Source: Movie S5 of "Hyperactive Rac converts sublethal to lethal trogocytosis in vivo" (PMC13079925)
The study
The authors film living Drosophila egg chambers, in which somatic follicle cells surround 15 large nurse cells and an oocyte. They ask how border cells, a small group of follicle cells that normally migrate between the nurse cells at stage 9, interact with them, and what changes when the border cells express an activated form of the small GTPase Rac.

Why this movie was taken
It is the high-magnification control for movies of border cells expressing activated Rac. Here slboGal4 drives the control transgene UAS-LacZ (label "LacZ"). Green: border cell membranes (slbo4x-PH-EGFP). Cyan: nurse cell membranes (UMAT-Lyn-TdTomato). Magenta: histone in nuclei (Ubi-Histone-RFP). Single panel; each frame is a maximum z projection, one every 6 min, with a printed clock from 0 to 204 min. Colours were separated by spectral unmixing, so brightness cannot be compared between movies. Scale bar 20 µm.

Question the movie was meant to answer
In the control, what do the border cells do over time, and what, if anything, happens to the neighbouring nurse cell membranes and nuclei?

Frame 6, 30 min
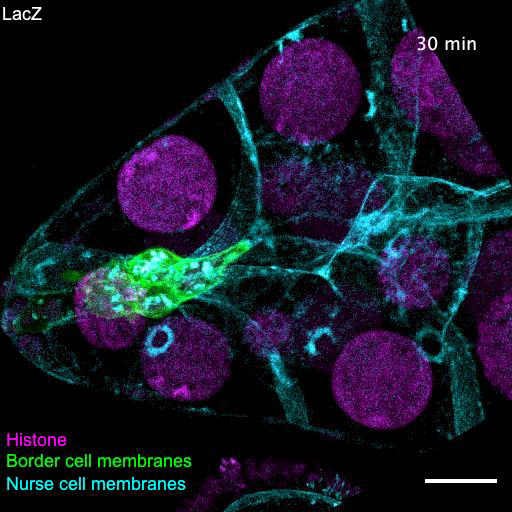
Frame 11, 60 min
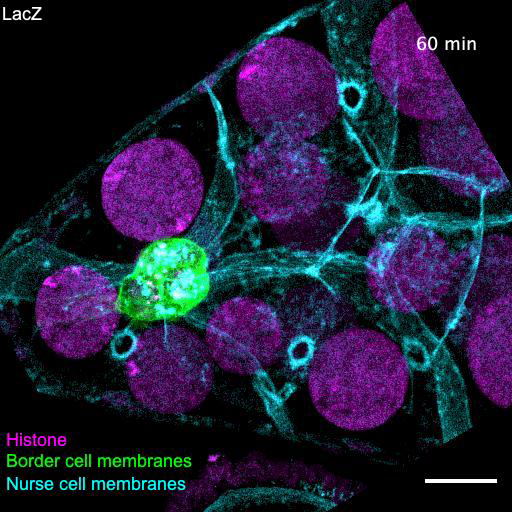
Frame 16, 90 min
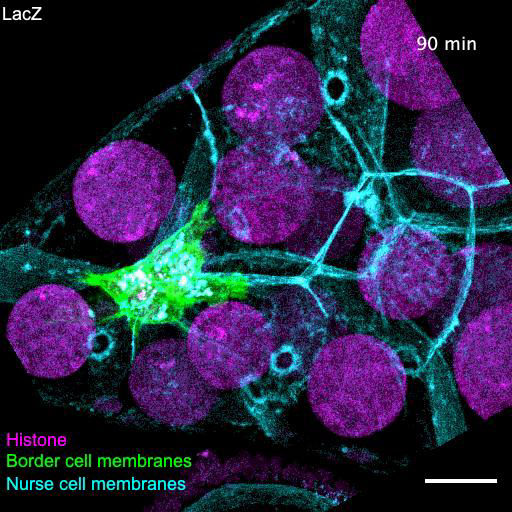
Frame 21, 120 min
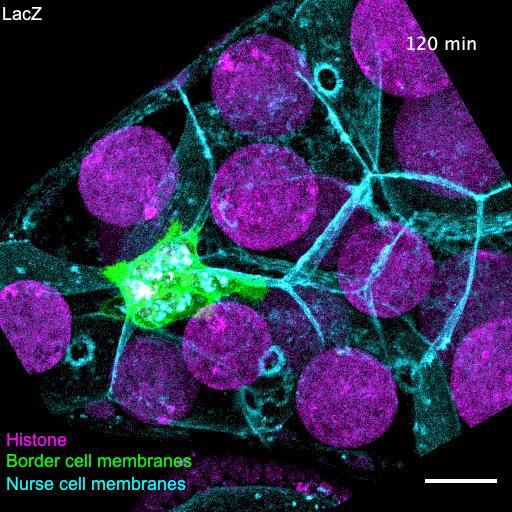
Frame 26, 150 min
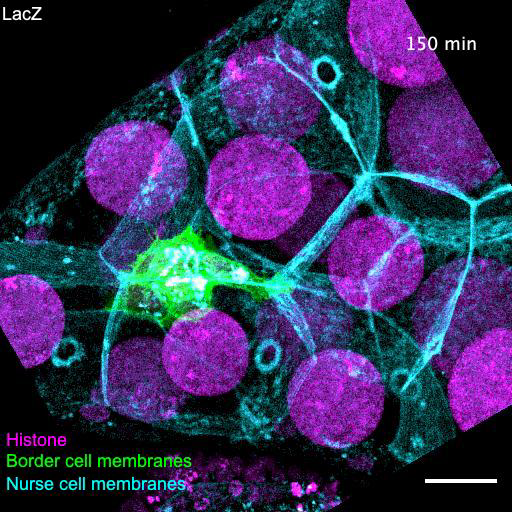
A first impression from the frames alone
The cargo changes from large nurse cell membrane clumps to small, ring-like puncta that also carry histone-channel signal. Seen: early Lyn-TdTomato inclusions are coarse clumps. By 156-204 min many are smaller, rounder and sometimes ring-like, and overlap more with the other channels. Small histone-channel spots without obvious Lyn-TdTomato also appear in the cluster (for example 54-60 and 84-102 min), while the border cells' own nuclei look dim. Inference: this could be maturation and fragmentation of phagosomes. It also raises the idea that border cells take in nurse cell content as well as membrane. In other work, Drosophila female germ cells store histones on lipid droplets, a possible non-nuclear source. Spectral bleed-through between the two red proteins and rising PH-EGFP are serious alternatives.

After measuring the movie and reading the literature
Red spots in border cells: possibly colour leakage
Nurse cell membrane swallowed by migrating fly border cells shows signal in the histone colour channel in this one film, but it lies mostly where the membrane colour is saturated and may be leakage between two red proteins; where the signal comes from was not tested, and the claimed shrinking of the cargo was not found.

The tests that would decide this finding, single-fluorophore unmixing controls and a germline-only histone tag without TdTomato, cannot be run on these films. What follows separates what is seen from an inferred cause, and the main movie is one egg chamber.

Border cells in this control migrate loaded with nurse cell membrane. The first reader proposed that coarse clumps become small rings that also carry histone signal. Red puncta are there in 35 of 35 frames, rise from 4-12 to 11-30 per frame, and exceed what colour compression produces. The other parts were not confirmed. Half-maximum cargo size does not fall, 3.6 to 5.5 um; crowding could hide a small decrease, and ring-like profiles do become more frequent. In S1, without a histone marker, size also does not fall, while fading alone makes thresholded objects shrink. Red without nearby cyan occurs at 25 of 560 detections, by a permissive test.

Leakage between the two red proteins is the leading explanation, at about 50%. Nurse membranes redden with displayed cyan in S5, and the S6 membrane junction carries red at saturated cyan in 7 of 7 frames; S6 cargo exceeds the junction there in 1 of 7. Several measurements speak against it. In S5 the cargo is redder than membrane at equal displayed cyan (145 against 66) and gains red over time (108 to 162) much more than membrane does (57 to 67). The cyan-red correlation falls, although clipping biases it. Nurse nuclei double in red in parallel with the cluster, so the rise is not unique to cargo, but a uniform gain change is not the answer since membranes barely change.

The chief rival, about 30%, is real red signal in lysosomes. In S14, without TdTomato, LysoTracker puncta in border cells carry a histone-channel excess of 37.6 against 2.8 in a re-encoded null (154 detections, 69% above 20). LysoTracker leakage is not excluded. RFP persisting in lysosomes is known. Whether any comes from nurse cells cannot be seen with a ubiquitous histone tag.

The source paper reports the membrane cargo, larger fragments from stage 8 to 9, and acidic puncta; Fig. 3C shows white cargo uncommented. SI Fig. S3 was read as legend only. Histones on lipid droplets are known in embryos, but droplets were not marked here. What is left as new is only an unexplained histone-channel signal on cargo, probably in large part an imaging artefact, and I score it low.

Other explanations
1. Lysosomal red signal not from Lyn-TdTomato (autofluorescence, or the border cells' own Histone-RFP/free RFP): about 30%. For: in S14, unsaturated LysoTracker puncta in border cells have a histone-channel excess of median 37.6 (IQR 13.5-53.5; 154 frame-wise detections, 69% above 20) against 2.8 in a re-encoded null (4% above 20); excess correlates only weakly with LysoTracker (r 0.28); 62 of 199 histone-channel peaks had no LysoTracker nearby, though nuclear texture could give these. Against: LysoTracker bleed-through not excluded; 16 puncta outside the cluster also show excess (24).
2. Uptake of nurse cell histone, including droplet-bound: about 10%. For: cargo comes from nurse cells. Against: no red piece was seen leaving a nurse cell; Ubi-Histone-RFP cannot reveal origin; no droplet marker.
3. Other or mixed, including nurse nuclei projected through the cluster: about 10%.
Separate question, size: true fragmentation in this movie about 10%. No decline in checks. In S1 a fixed threshold shrinks the largest connected object from 13.2 to 2.4 um while membrane signal outside falls from 75 to 17 and half-maximum size does not fall, so fading can look like fragmentation. Rising ring count speaks for it.
Codec or repeated frames: rejected as main cause.

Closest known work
Nearest: PMC13079925 (source, opened): same cells, cargo and acidic puncta; left over is only the unexplained histone-channel signal on the cargo. PMC6089599 (opened at passages): H2A, H2B and H2Av on lipid droplets in Drosophila embryos; no border cells or uptake. PMC3931630 (opened at passages): mRFP and mCherry keep fluorescing in lysosomes and tags can be cleaved there; an ordinary route to red lysosomes, in cultured cells. PMC6613820 (abstract only): follicle cell lysosomal machinery kills nurse cells late. PMC2806835 (abstract only): among proteins tested in immune cells, only plasma-membrane-anchored ones moved by trogocytosis. No search result seen described histone in border cell cargo; the search was short and abstract-level.

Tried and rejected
Tracking single puncta and single planes: not done; only projections are available and the counts are frame-wise detections. Per-object R/cyan ratio: unusable for bright puncta since blue clips at 255. Fixed-threshold area: confounded by merging and fading. Automatic cluster mask in S6 landed on nurse membranes; replaced by fixed boxes, which include border nuclei. S3 bright-cargo red discarded: nurse nuclei underlie the cluster. Membrane 'ridge' red in a check discarded: low red was part of its selection. My earlier reading that a rise in overall red level explains the cargo was narrowed: membrane red at equal cyan rises little.

